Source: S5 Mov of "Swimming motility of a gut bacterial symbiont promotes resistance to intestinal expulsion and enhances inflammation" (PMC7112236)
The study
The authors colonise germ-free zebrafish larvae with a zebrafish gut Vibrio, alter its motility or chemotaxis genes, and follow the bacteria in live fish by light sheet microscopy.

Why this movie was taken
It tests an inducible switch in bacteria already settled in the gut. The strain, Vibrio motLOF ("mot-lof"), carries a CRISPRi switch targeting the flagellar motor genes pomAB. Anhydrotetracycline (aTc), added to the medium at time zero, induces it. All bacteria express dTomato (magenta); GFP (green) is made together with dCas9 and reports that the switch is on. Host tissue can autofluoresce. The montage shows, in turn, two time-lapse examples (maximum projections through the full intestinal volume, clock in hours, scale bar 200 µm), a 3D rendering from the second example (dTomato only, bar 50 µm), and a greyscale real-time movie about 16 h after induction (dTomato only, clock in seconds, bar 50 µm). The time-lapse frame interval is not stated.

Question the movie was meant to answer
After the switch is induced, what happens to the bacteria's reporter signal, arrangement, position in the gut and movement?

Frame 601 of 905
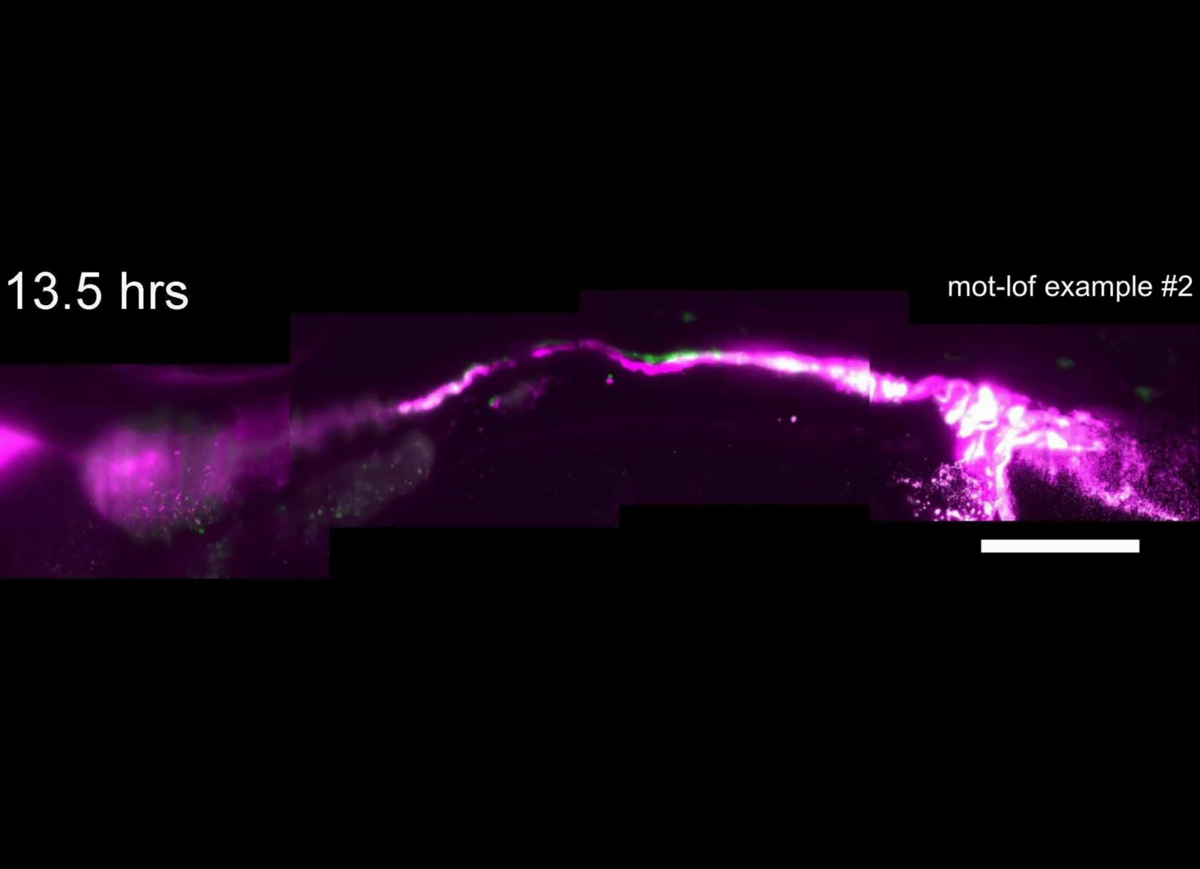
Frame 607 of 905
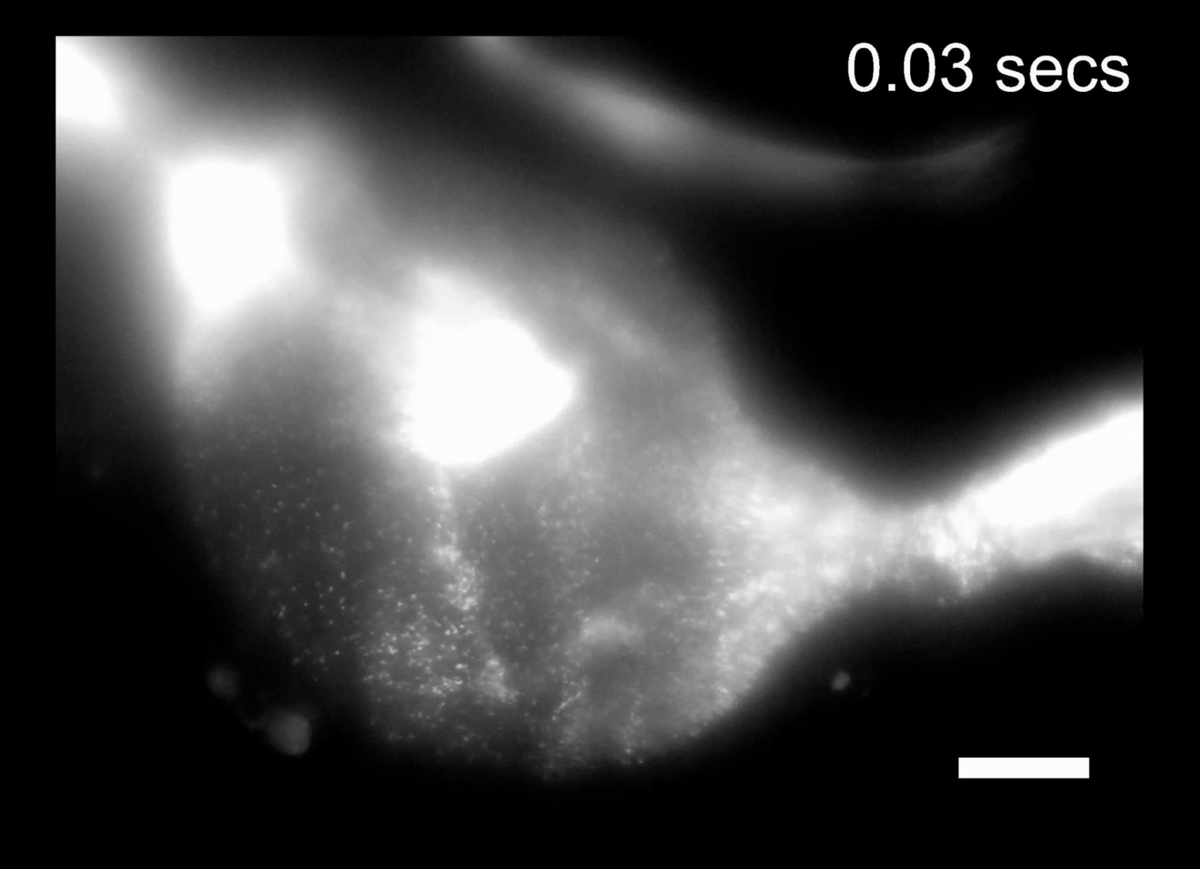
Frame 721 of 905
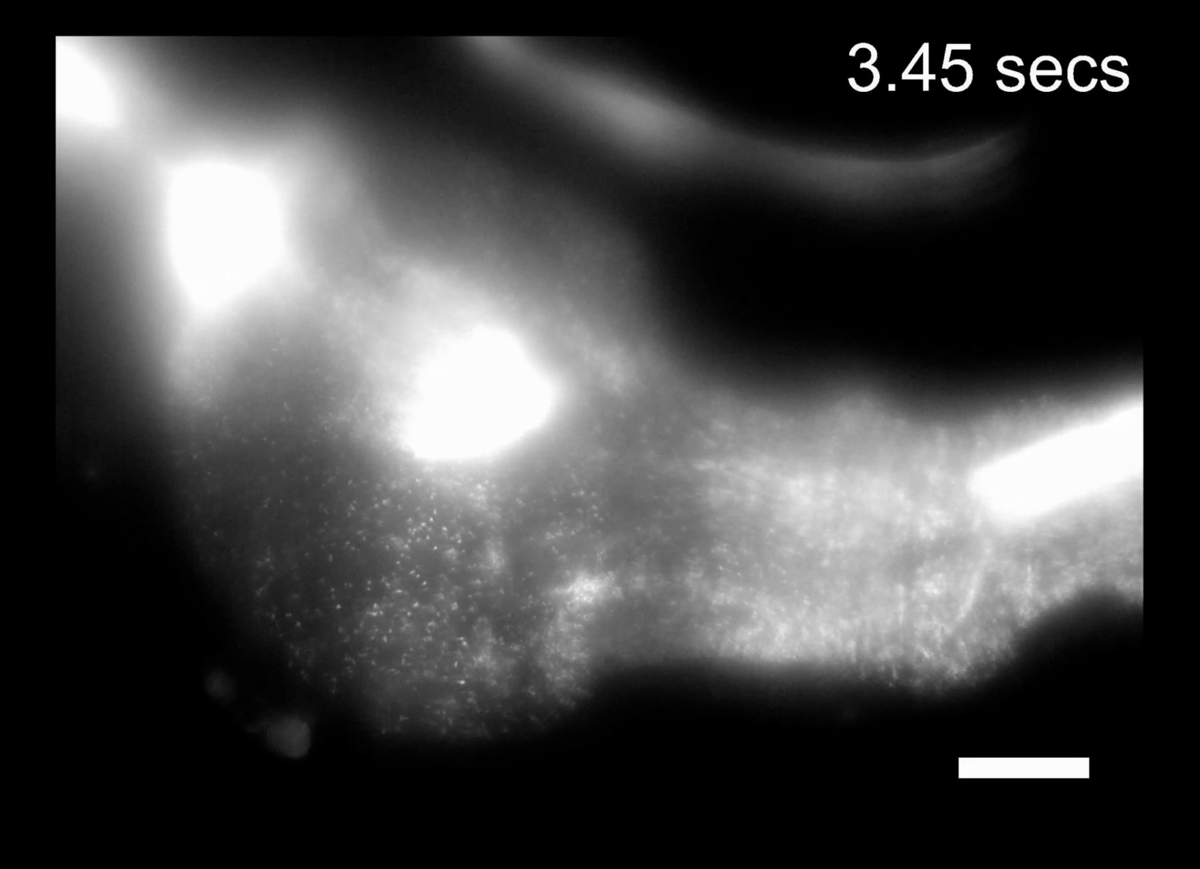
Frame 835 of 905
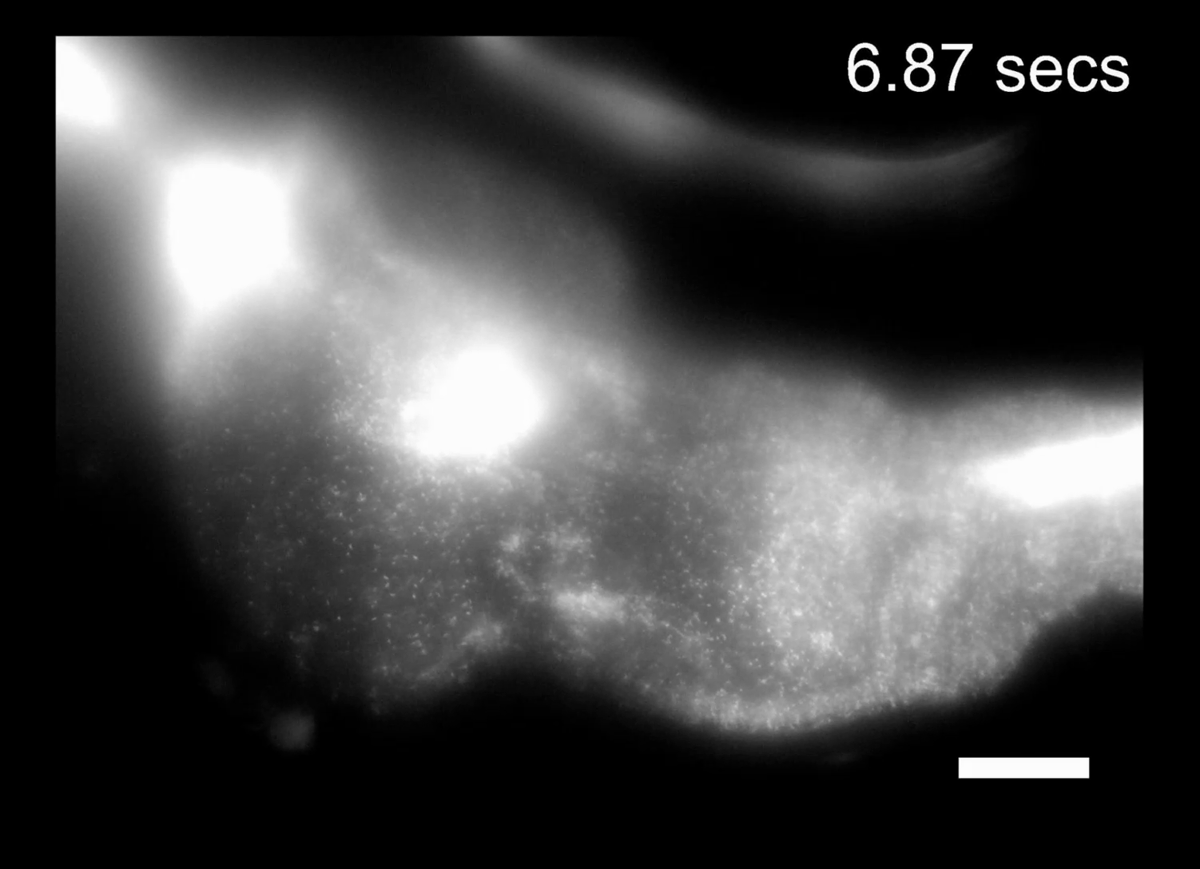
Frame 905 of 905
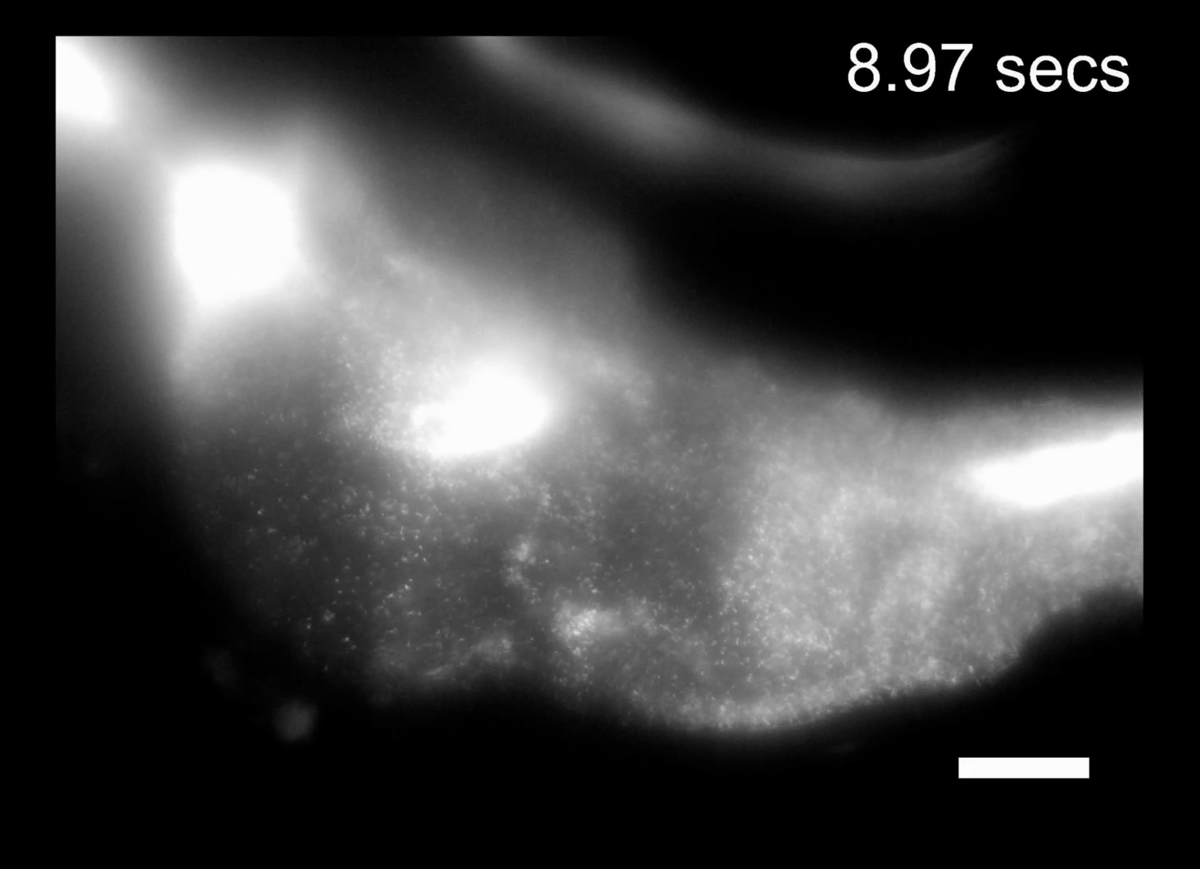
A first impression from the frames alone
Gut transport selects opposite bacterial states on two time scales: a single stroke moves loose cells, but over hours the packed plug leaves and loose cells stay. Over half an hour (9.5 to 10 h) the second fish's aggregate leaves the bulb as a compact plug while separate specks remain behind. In the 9 s view the reverse holds: loose specks stream through the opening junction, while the front mass, middle aggregate and midgut mass barely move. The background does not explain why cohesion favours expulsion if ordinary strokes spare packed masses. I infer two transport regimes. Frequent weak strokes may slosh loose cells reversibly, while rare large contractions may grip a plug that fills the lumen. Expulsion would then depend on aggregate size relative to lumen width more than on swimming alone.

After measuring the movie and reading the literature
Gut junction flow moves bacteria mostly by place
In one nine-second view of one fish larva's gut, how far small bacterial specks moved depended mainly on how near they were to the widening gut junction, and other clips show packed clumps moving or staying in ways that do not fit the proposed rule that single strokes move loose cells while hours remove packed ones.

The test this question most needs cannot be run on these movies: large plugs and loose cells at the same place through one strong contraction, filmed continuously. The time-lapse skips single strokes and the real-time clip holds one stroke in one unidentified fish.

The first reader saw a packed clump leave the second fish's bulb over half an hour while specks stayed, and specks streaming in nine seconds while packed masses barely moved. It proposed that strokes act on loose cells and rare large contractions act on plugs.

The clump does leave: strongly green bulb area falls from 3207 to 295 pixels in one time step while 105 red specks remain. This is one event. A dense, mainly red mass also remains, and by 13.5 h the specks are down to 29.

In the nine-second clip the junction widens from about 60 to 160 um and flow runs towards the midgut. Specks near the junction move about 40 um, those at the bulb's front about 8 um, and those beside the front mass 3 um, within tracking error. For 343 specks, neighbours' motion predicts displacement with R2 0.89, inflated by overlapping windows, and local packing has no effect once position is removed (rho -0.003). Two of three small cohesive objects move like their neighbours; the third, a clump, moves 2.6 um where neighbours move 21. Large masses are saturated, so this is not shown for them.

Other clips do not follow the rule either. In S1 a packed che mass moves within one stroke. There, and in mot, brighter points move more than dim ones even with position removed (rho 0.40 and 0.21), so place is not the whole story. In example 1 specks fall from 157 to 12, later rise to 112, and a packed mass fills the bulb and stays. In S3 mot, bulb specks fall while a downstream mass grows for five hours and then leaves, but some of that bulb signal was packed.

The source paper describes packing, abrupt expulsion and residual foregut cells, and its Figs 3 and 4 plot collapses and posterior shifts. Wiles 2016 already saw midgut aggregates enter and leave the field with contractions.

Seen: displacement graded by place in one stroke, and one plug exit. Untested: why the front is still, what makes a plug leave, and whether size, attachment or swimming decides it. The two-regime rule is not supported, but not fully excluded.

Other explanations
1. Two transport regimes as proposed: about 10%. For: the plug leaves within one 30 min step while specks remain; the front mass and one clump barely move in the clip. Against: che-midgut mass moves in one stroke; packing has no effect at matched position; example 1 runs in the opposite order; flow in the clip is net forward, so reversible sloshing is not shown, though 9 s cannot exclude a later return.
2. Saturation, haze and out-of-plane light make masses look still: about 35% as a contributor. For: all three masses clip at white; the middle one loses 60% of its saturated area. Against: specks beside the front mass are still too.
3. Motility state: only switched, aggregated cells leave and swimmers resist flow: about 30% as a contributor. For: the plug is strongly green, the retained front mass mainly red. Against: green specks also remain (83 at 10.0 h), and the front mass fades by 13.5 h. Untested in the clip: no GFP.
4. Attachment to wall or mucus holds some objects: about 25% as a contributor; would explain the clump. Untested.
5. Size against lumen width decides expulsion: cannot tell, not measured here; size-dependent expulsion is already modelled in PMC8514234.

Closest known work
Nearest: PMC4961409 (Wiles 2016, opened in passages). Same: rigid aggregates in the midgut are strongly affected by contractions and enter and leave the field several times, while motile planktonic Vibrio keep their distribution; abrupt collapses. Differs: Aeromonas aggregates, motile rather than switched-off Vibrio.
PMC7112236 (source, opened in passages): same plug expulsion with residual cells; no comparison of time scales.
PMC8514234 (opened in passages): models size-dependent expulsion with unknown exponent; no per-stroke tracking.
PMC8821699 (opened in passages): strong contraction events at a food bolus and separate regular weak movements; food and muscle, not bacteria.
PMC10998401 (opened in passages): E. coli accumulate in intestinal folds; not about expulsion by state.
Left as new: only a position-resolved displacement measurement for 343 specks in one stroke.

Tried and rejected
First version of this report claimed place rather than packing without a matched test; a check ran it, supports it for specks in the main clip (packing rho -0.003) but not in S1 (rho +0.40 and +0.21), and 1 of 3 cohesive objects disagrees, so the claim was narrowed and lowered from 80% to 65%. Grid patch tracking mixed specks and tissue and was replaced by speck tracking. Zone comparison in S1: mot x<250 bright clumps 26.7 px against 16.9 dim, at 250-400 25.7 against 25.6; che-midgut bright points had larger net shift in 3 of 4 zones and about equal in 1. Saturated-span kymograph of che-midgut: posterior edge 603 to 489 to 555 px, partly intensity change. Frames 517-561 repeat one still. Searches 21, 22, 25, 26, 27, 35 found no per-stroke comparison of loose and packed bacteria.

